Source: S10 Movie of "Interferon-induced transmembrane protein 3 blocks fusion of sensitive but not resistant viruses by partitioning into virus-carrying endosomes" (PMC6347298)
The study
The authors label single virus particles with fluorescent proteins and film their entry into living human lung epithelial A549 cells, with or without the antiviral protein IFITM3, to test how IFITM3 acts on different viruses.

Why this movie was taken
It is part of the basic description of Lassa entry in control cells (A549 transduced with empty vector, no added IFITM3). The particle is an HIV-1 core carrying the Lassa virus glycoprotein GPc. Red is mCherry, free inside the particle and able to leave through a fusion pore; green is YFP-Vpr, attached to the viral core and dimmer at acidic pH. Overlap looks yellow. The cell itself is not labelled. Particles were bound in the cold and entry was started with warm buffer. Single panel; Z-stacks were taken every 6–8 s and the view is probably a projection. The printed clock runs from about 27:53 to 50:25 (min:s). Playback is slowed in places, so use the clock. White arrows, if seen, were added by the authors. Scale bar 4 µm.

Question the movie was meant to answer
Do the red and green signals of a single particle change during entry, and if so, when and how relative to each other?

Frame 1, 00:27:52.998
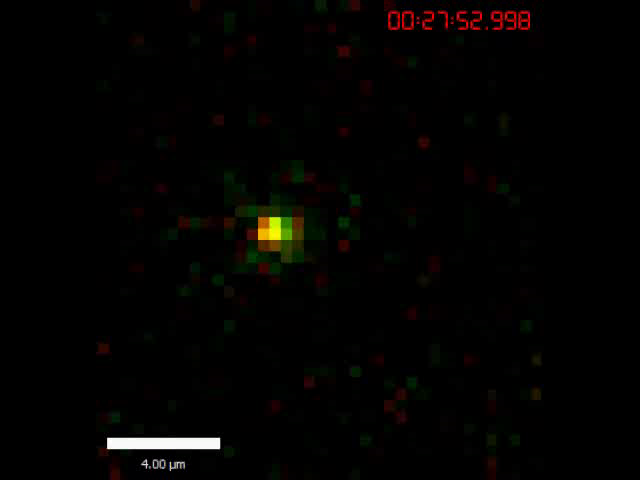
A single Lassa pseudovirus, an HIV-1 core inside an envelope carrying Lassa GPc, is still intact on or in an unlabelled A549 cell. It shows as one compact spot with strong mCherry and YFP-Vpr together, so its content has not been released through a fusion pore and its core is probably not strongly acidified. The slight offset between the two signals is about one pixel and probably reflects particle motion between channels, since the roughly 0.1 µm virion is too small to resolve.

In other work, Lassa glycoprotein binds α-dystroglycan at the cell surface, the virus is taken up into endosomes, and falling pH switches the glycoprotein to LAMP1 and triggers membrane fusion. A pore would let free mCherry escape into the cytosol, while YFP-Vpr stays with the core. YFP-Vpr should dim if protons reach the particle's interior and brighten again if a pore reconnects the core with neutral cytosol. Together the markers can therefore separate acidification from fusion, here without added IFITM3.

By the clock it is nearly 28 minutes in, late enough for uptake, but with no membrane or endosome marker the frame cannot tell whether the particle is at the surface or already internalized.

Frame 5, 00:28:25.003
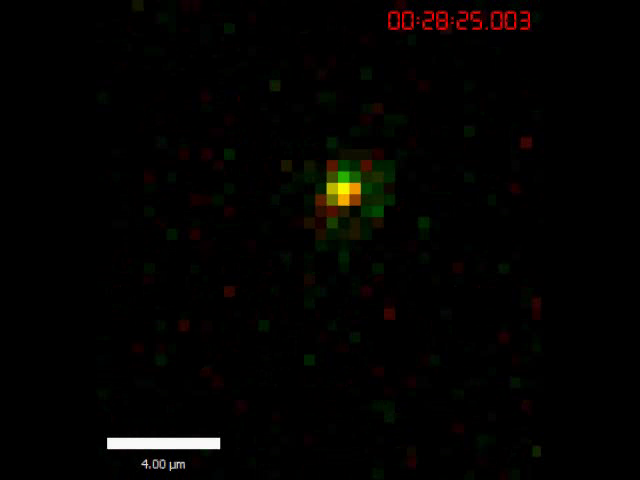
The particle switches from near-standstill to a fast move, which suggests that A549 motors have begun carrying the compartment that holds it. It creeps only a few tenths of a micrometre over the first 24 s, then jumps about 2.5 µm within one 8 s interval, an average of at least 0.3 µm/s. In other cells, dynein and kinesin pull endosomes along microtubules in such stop-and-go bursts, so the particle is probably internalized. A single step cannot prove this: carriage along the cell surface or a shift of the whole cell could also move it, and no other landmark is visible.

mCherry and YFP-Vpr travel together and both stay bright, so the particle moves as one unit, with no sign of a fusion pore releasing mCherry or of marked acidification of the core. The small offset between them changes direction from frame to frame, even while the particle is nearly still, so pixel noise probably contributes to it as well as motion.

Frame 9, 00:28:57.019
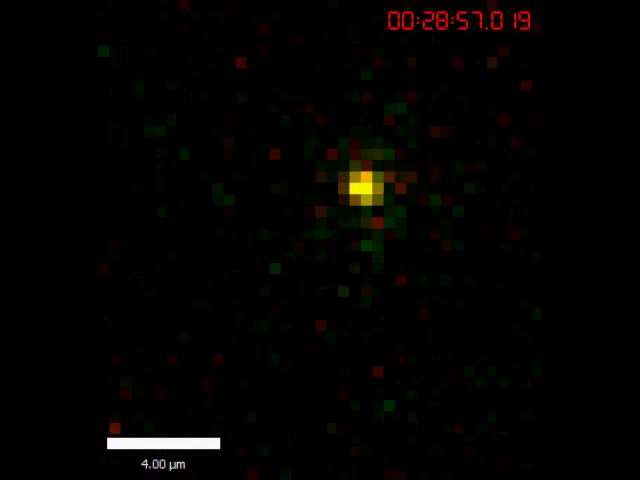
The compartment carrying the particle stops after its fast run. It moves only about another 0.5 µm in the first 8 s, then stays within roughly 0.2 µm for the remaining 24 s. Run followed by pause fits the stop-and-go transport already suggested. The motors have probably disengaged, are pulling against each other, or the endosome has become tethered, for example at a microtubule crossing or to another organelle. A surface particle that is briefly dragged and then held would look the same, so the pause does not prove uptake.

The particle itself shows no clear change of state. mCherry stays concentrated with YFP-Vpr, so there is no sign that a fusion pore has released it, and YFP-Vpr stays bright, so the core has probably not acidified strongly. Because the brightest pixels look saturated, a modest pH drop could be hidden. The two markers now overlap almost completely, as expected if the earlier offset was only motion and pixel noise.

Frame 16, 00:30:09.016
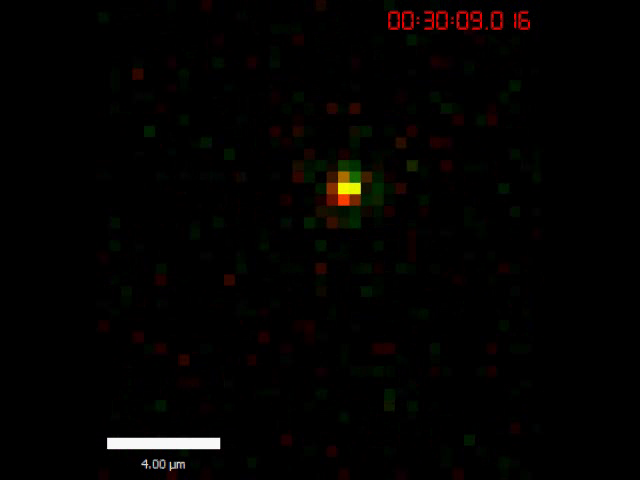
The virion's interior may be starting to acidify. Over these 72 s YFP-Vpr falls by roughly a quarter, most clearly in the dimmer rim of the spot because its brightest part is saturated, while mCherry keeps its level. A drift out of focus should dim both markers. The loss is still modest, so noise and bleaching remain possible, but it is larger than the earlier flicker and runs in one direction.

The virion has probably not fused. mCherry stays concentrated in the same spot as YFP-Vpr, whereas in other work an enlarging pore lets it drain into the cytosol. The endosome around the virion could already be more acidic than its contents, because the marker senses the virion's interior and an intact envelope can delay proton entry. The more mCherry-rich edge of the spot may reflect slight channel misalignment and is not evidence that the core is separating.

The compartment remains in its pause. It wanders within roughly 0.6 µm, with small back-and-forth steps and no new run. That confined jiggle fits an endosome that is tethered or held between opposing motors in a crowded cytoplasm, though a particle held at the cell surface could behave the same way.

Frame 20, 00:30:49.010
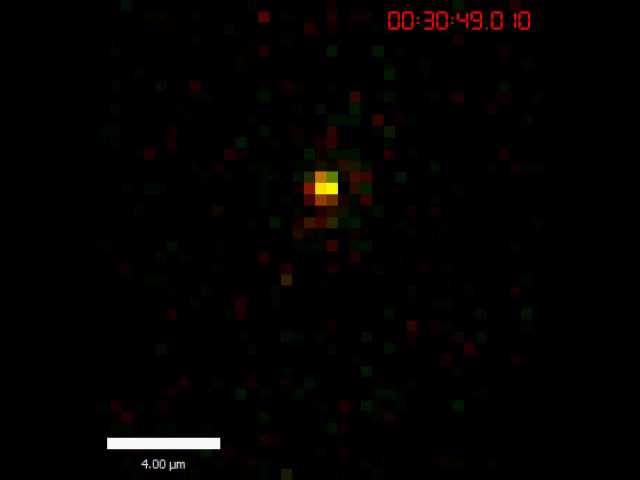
The inside of the virion is probably acidifying gradually. YFP-Vpr keeps falling over these 40 s, to roughly 40% below its starting level, while mCherry stays concentrated and unchanged. The dip at 30:33 is part of this decline rather than a flicker: one part of the spot is bright again at 30:49, but the particle's total YFP-Vpr is not. Loss of focus should dim both markers, so protons entering from an acidic endosome are the better explanation. Bleaching that affects only YFP-Vpr is not excluded. The retained mCherry gives no support for an enlarging fusion pore, and a pore to neutral cytosol should raise YFP-Vpr rather than lower it.

The compartment holding the particle creeps rather than runs. After about 8 s in place it drifts roughly 0.7 µm, mostly in one direction, over the next 32 s. At about 0.02 µm/s, this is more than tenfold slower than the earlier burst, so sustained motor transport is unlikely. A loosely tethered endosome carried by cytoplasmic flow, brief motor tugs, or slow movement of the whole cell would each fit. A particle at the surface would move the same way, although the YFP-Vpr loss favours an endosome.

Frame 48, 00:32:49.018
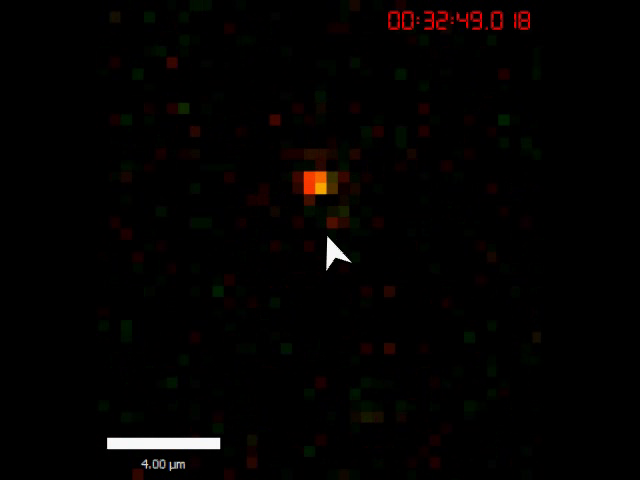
The inside of the virion probably continues to acidify. Over these two minutes YFP-Vpr falls further, to about a third of its starting level, with some flicker, while mCherry stays concentrated at an unchanged level. The particle therefore becomes mCherry-dominated by degrees rather than in one step, which suggests that protons enter slowly or that the endosome around the virion is itself acidifying over minutes. The authors' arrow, present from about 32:09, probably marks this loss. Defocus should dim both markers; bleaching of YFP-Vpr alone could also be gradual and is not yet excluded.

Protons have probably crossed the viral envelope, perhaps because low pH and GPc made that membrane leaky: later papers describe permeabilization of the viral membrane before Lassa GPc-mediated fusion [PMC9410554, PMC8448326]. A pore to the neutral cytosol would instead restore YFP-Vpr and, if large enough, drain mCherry; neither is evident, so fusion has probably not occurred. Acidification also strengthens the case that the A549 cell has internalized the particle, which now stays within about 0.7 µm. Recovery of YFP-Vpr would test this, since bleaching or loss of the core should not reverse.

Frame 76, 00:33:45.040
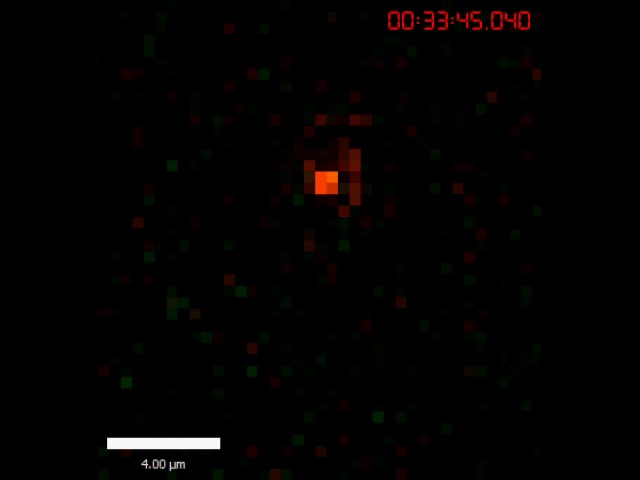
The inside of the virion probably reaches a settled acidic pH. YFP-Vpr drops to about a fifth of its starting level by 32:57 and then holds there through 33:45 with only small flicker, while mCherry is unchanged. The whole decline took roughly three and a half minutes. A fall that stops at a floor fits an interior that has come close to the pH of its endosome better than steady bleaching, though this plateau is still short.

The virion has probably not opened a pore large enough to release mCherry, which remains bright and compact while YFP-Vpr shows no lasting recovery. A faint, changing mCherry halo surrounds the particle, most obvious at 33:45. It is probably out-of-focus light or noise, since freed mCherry should disperse through the cytosol and leave the spot dimmer. Saturation could still hide a small loss.

The compartment stays within about half a micrometre, so the A549 cell needs no long-range transport for the virion to acidify.

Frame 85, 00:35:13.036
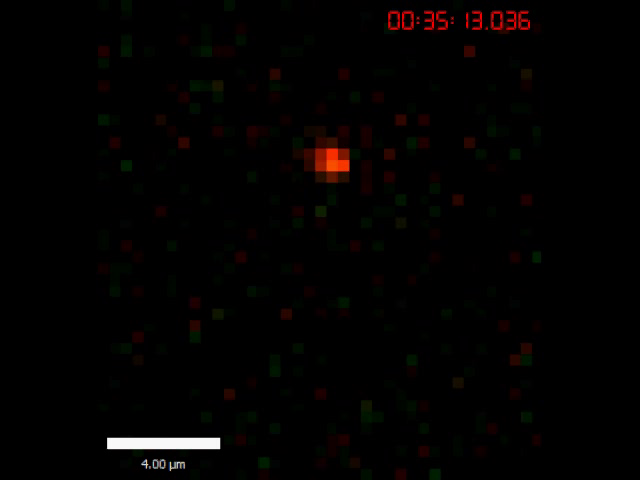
The virion stays in the state it has already reached, with an interior that is probably acidic and an envelope that has probably not opened a large fusion pore. Over these 88 s mCherry remains compact and bright with no stepwise loss, while YFP-Vpr holds at about a fifth of its starting level. A little YFP-Vpr returns around 33:53 to 34:01, but this lasts only one or two frames and the signal is back at its floor by 34:09. A pore to neutral cytosol should have given a sustained recovery, so the simplest reading is a core held at low pH.

The faint mCherry halo changes shape from frame to frame and has largely faded by 35:13 without the spot dimming, which further argues against released mCherry.

The compartment drifts about 0.8 µm, mostly after 34:09. At roughly 0.01 µm/s this is probably loose tethering or cytoplasmic or whole-cell movement, not a motor-driven run.

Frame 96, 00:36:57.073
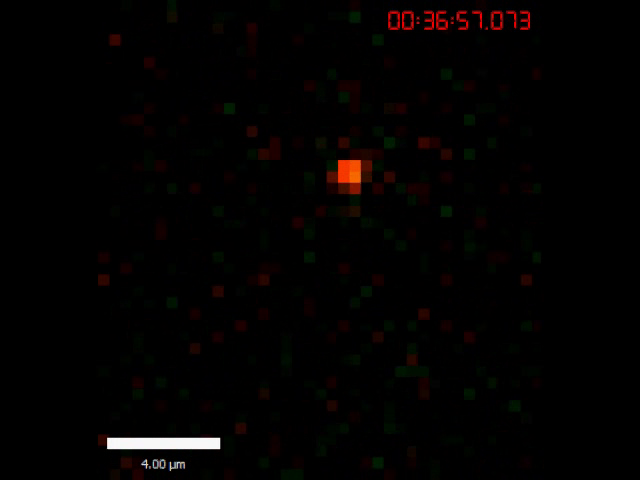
The virion holds its state, with an interior that is probably still acidic and no fusion pore large enough to drain it. Over these 104 s mCherry stays bright and compact with no stepwise loss. YFP-Vpr stays near a fifth of its starting level, flickering in one or two pixels of the same spot. This residue may be dimmed YFP-Vpr on a core still inside the particle, although mCherry light leaking into the YFP channel could supply part of it. A decline over about three and a half minutes followed by a plateau fits a core whose pH has settled near that of its endosome better than steady bleaching.

The compartment wanders back and forth within about 0.9 µm with no run, so the slow drift noted earlier has not continued as directed movement. A loosely tethered endosome would behave this way. The long wait suggests that acidity inside the virion is not by itself enough to open a large pore promptly. GPc may still need LAMP1 or a suitable endosome: in other work human LAMP1 and the late-endosomal lipid BMP both promote Lassa GPc-mediated fusion [PMC9410554, PMC8448326]. This movie cannot show either.

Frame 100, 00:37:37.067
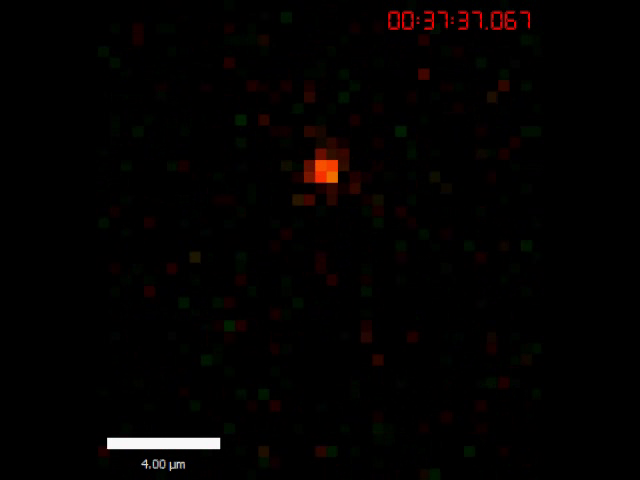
The virion's state does not visibly change over these 40 s: it probably still holds an acidic interior, and no large fusion pore has opened. mCherry stays concentrated with the residual YFP-Vpr. The bright core of the mCherry spot shrinks somewhat at 37:13–37:21 but recovers by 37:37. Content lost to the cytosol could not return, so this was probably focus or pixel noise rather than release. YFP-Vpr rises in a single pixel at 37:37, within its earlier flicker and too little to signal contact with neutral cytosol.

The compartment again creeps, shifting about 0.8 µm, mostly to one side in steps of up to about 0.5 µm, with some backtracking along the other axis. The net rate, near 0.02 µm/s, resembles the creep around 30:49. Loose tethering with brief motor tugs or cytoplasmic or whole-cell movement fits better than a sustained run. Slow net drift has therefore resumed without any accompanying change in the virion.

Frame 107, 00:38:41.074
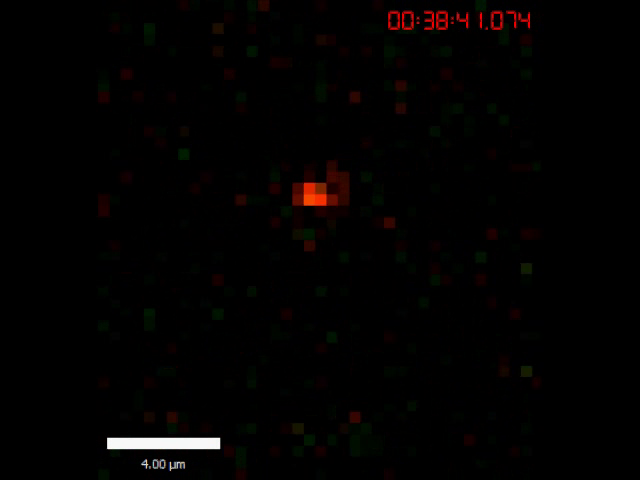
The virion probably keeps its acidic interior and still has not opened a large fusion pore. mCherry narrows to a small spot around 38:01, but a compact bright spot is back by 38:33. Released mCherry could not return, so this was focus or pixel noise, like the dip near 37:13. By 38:41 the spot is slightly less bright overall, within that same flicker. YFP-Vpr contributes a little more in one or two pixels at 37:53–38:01, then falls back by 38:33. Contact with neutral cytosol should have produced a lasting rise, so this brief flicker gives no evidence of a pore, though a small or transient one could be missed.

The compartment shifts about 0.9 µm over 64 s, mostly to one side. More than half of that comes in the last 8 s, at roughly 0.07 µm/s. This is well below the early burst, so a brief motor tug on a tethered endosome is plausible, but whole-cell movement would also fit.

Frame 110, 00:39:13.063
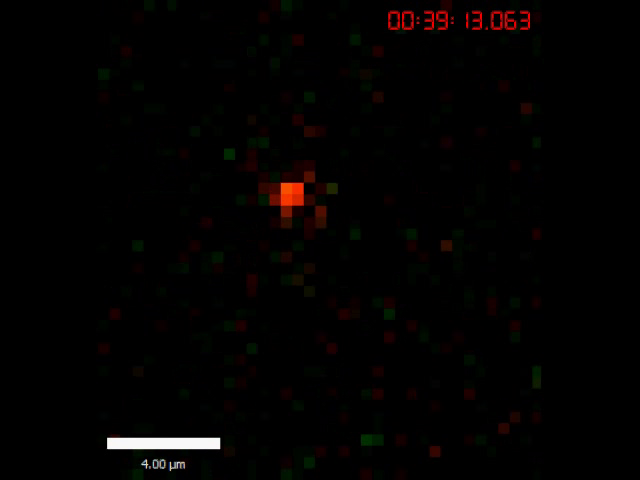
The virion probably keeps its acidic interior, and its compartment makes one short move and then stops. Of the roughly 0.8 µm shift, about 0.6 µm comes in the first 8 s, near 0.07 µm/s. That matches the step just before 38:41, so the move lasted about 16 s. Little follows by 38:57, and the particle is in the same place at 39:13. Move-and-stop fits a brief motor pull on a tethered endosome somewhat better than steady cytoplasmic flow, but movement of the cell is still possible.

Large-pore fusion remains unlikely: mCherry narrows at 38:49 but is again compact and bright by 38:57. YFP-Vpr rises in one pixel at 38:49 and falls back, so there is no lasting return to neutral pH.

A weak mCherry patch trails the particle, but it lay on that same side before the move and does not depend on the direction of travel. It is therefore more likely optical spread of the particle's own light than freed protein or a neighbouring object left behind.

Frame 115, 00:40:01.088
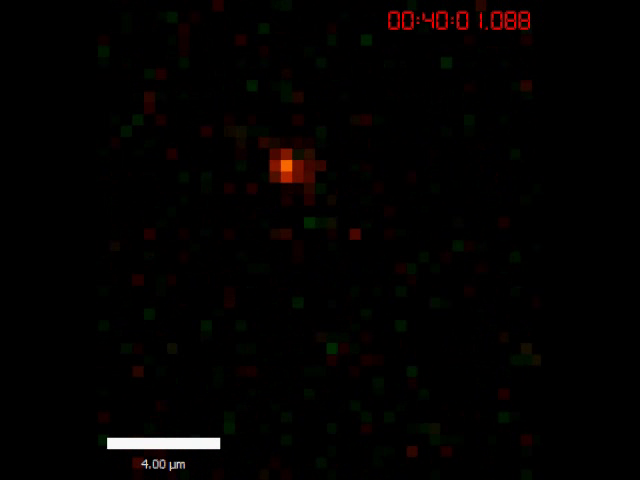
The virion probably keeps its acidic interior while its compartment resumes a slow creep. After staying nearly still until about 39:29, the compartment moves roughly 0.8 µm over the next 32 s, almost all in one direction. Near 0.025 µm/s, and without the single large step seen around 38:41, this resembles the creep near 30:49. Brief motor tugs on a tethered endosome, cytoplasmic flow or movement of the whole cell would each fit.

mCherry stays concentrated throughout. At 40:01 its bright centre narrows to one strong pixel, but the light is only spread differently and the particle's total mCherry has not fallen, so this is not partial release through a pore. YFP-Vpr contributes slightly more to that pixel, within its earlier flicker, so it gives no sign that the core has reached neutral cytosol.

The weak mCherry patch intermittently reappears on the same side, although the particle is now moving in a different direction. It is therefore probably optical spread rather than freed protein or a trailing neighbour.

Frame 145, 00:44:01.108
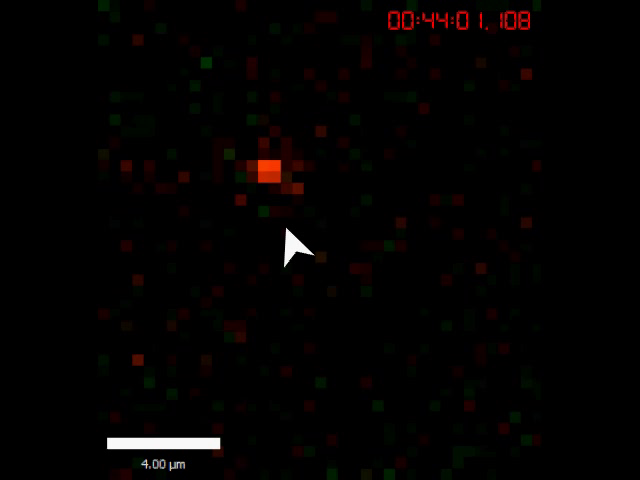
The virion probably holds its acidic interior for four more minutes without opening a pore large enough to drain it. mCherry stays compact, with frame-to-frame flicker but no stepwise or lasting loss through 43:53. YFP-Vpr stays weak but detectable, usually strongest in one pixel of the spot. This plateau now spans about eleven minutes, during which YFP-Vpr drifts down only slightly; that again favours a settled internal pH and leaves little room for bleaching as the cause of the earlier, much faster loss.

The authors' arrow reappears by 43:53, which suggests they place an event near here. At 44:01 the particle is slightly dimmer in part and shows less YFP-Vpr, but neither change exceeds earlier flicker. A fusion pore should next be tested by lasting mCherry loss, with YFP-Vpr recovery if the core reaches neutral cytosol.

The compartment moves about 0.6 µm to one side by 41:05, then drifts about 1.3 µm back the other way by 44:01, including one step of about 0.6 µm in 8 s near 43:37. Its net rate is under 0.01 µm/s, with no sustained run, consistent with a loosely tethered endosome, occasional motor tugs, or slow movement of the cell.

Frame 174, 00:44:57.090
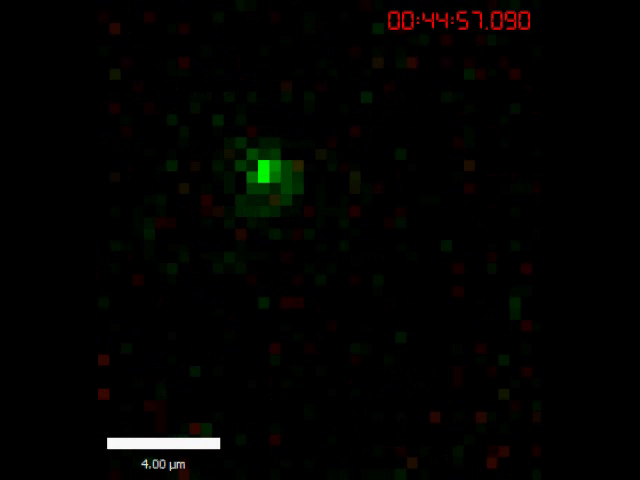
The virion fuses: GPc has probably opened a pore that joins its interior to the neutral A549 cytosol and widens enough for mCherry to escape. At 44:17 the particle is still mCherry-dominated. By 44:25 mCherry is almost gone and YFP-Vpr is bright, at least as bright as at the start of the movie, and both changes last through 44:57. A possible trace of mCherry in one pixel at 44:25 is absent by 44:33. Protons should equilibrate before the protein drains, but 8 s sampling cannot separate the two steps.

The near-complete YFP-Vpr recovery shows that the earlier dimming was mostly reversible acidification, so bleaching or core loss can no longer be its main cause. Lysis within an acidic endosome could release mCherry but should not restore YFP-Vpr, and a replacement particle is unlikely at nearly the same spot.

Fusion comes about 15 minutes after the dimming began and about 11 after it levelled off, without a preceding run, so acidity inside the virion was not immediately sufficient. In chicken cells, other work found an average lag from acidification to pore opening of about 18 minutes, shortened to about 8 by human LAMP1 [PMC9410554]. The core stays within about half a micrometre. YFP-Vpr's bright centre narrows by 44:57, but this may be flicker rather than uncoating.

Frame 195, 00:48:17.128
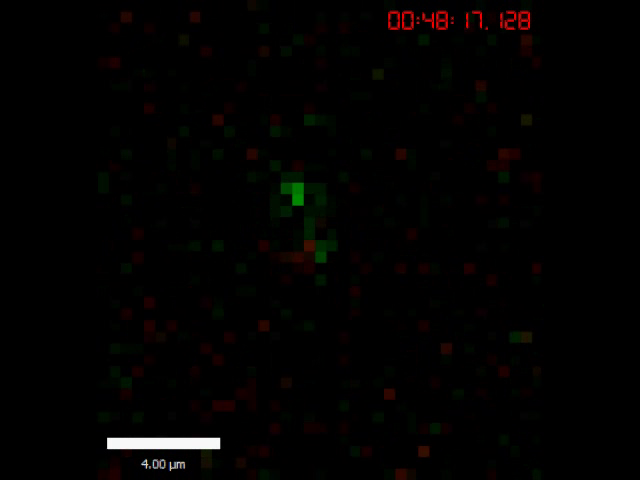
The fused particle's core remains in the A549 cell without its mCherry, so content release has now lasted nearly four minutes and fusion is well supported. YFP-Vpr holds close to its recovered level until about 45:29, so its narrowing at 44:57 was flicker. It then declines steadily, to about half by 47:13 to 47:37 and about a third by 48:17. Vpr is probably leaving the core. In other HIV-1 work, including A549-derived cells, tagged Vpr was shed over several minutes after fusion whatever the stability of the capsid, probably before uncoating [PMC4625717], so the loss is not a sign that the capsid has come apart. Bleaching is unlikely, because YFP-Vpr survived more than 16 earlier minutes of imaging and came back in full at fusion. Focus loss could contribute. Renewed acidification is less likely once the core is open to neutral cytosol.

The core stays nearly still until about 46:01, creeps about a micrometre by 47:37, then shifts roughly 1.3 µm by 48:17. It may be freer in the cytoplasm or still attached to the endosome.

At 48:17 a faint YFP-Vpr patch lies about 2 µm from the core; the mCherry beside it is no stronger than background noise. It is probably another dim object, and a single appearance does not show that the core has split.

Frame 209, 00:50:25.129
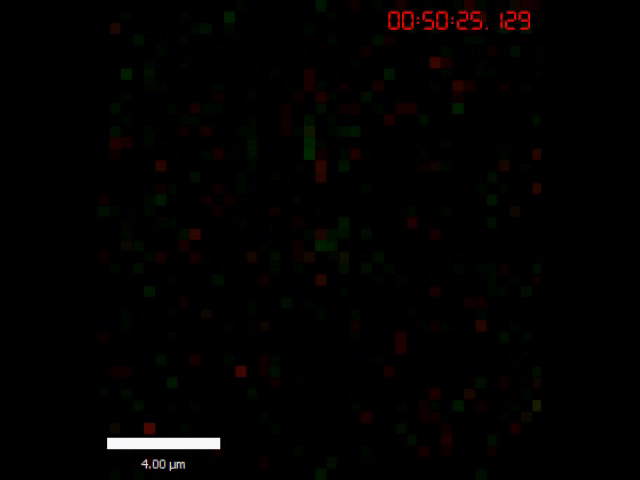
The core's YFP-Vpr signal fades nearly into background, about six minutes after fusion, so most Vpr has probably left it. The steady loss continues from about a third of the recovered level at 48:17 to traces after 49:53. Vpr shedding after fusion fits and, in other work, does not depend on capsid stability [PMC4625717], so it need not mean uncoating. Bleaching this fast would not match the slow drift before fusion, though movement out of focus could add to the loss. Renewed acidification is unlikely, since mCherry never returns and the core should still face neutral cytosol.

The core's identity becomes uncertain here. It is still one spot at 48:25 and an elongated smear at 48:33, but at 48:41 two compact YFP-Vpr spots of similar strength lie about 3 µm apart, one near the core's last place. The near one fades by about 49:13. The far one persists and, after a pause, drifts back by more than a micrometre before fading by 50:25. The core may have made a short run, about 3 µm in 16 s, past a second dim particle, or some YFP-Vpr may have separated from it. These frames cannot decide.

For this particle the order is clear: YFP-Vpr dims gradually first, then about 11 minutes after it levels off mCherry loss and YFP-Vpr recovery occur within one 8 s interval.

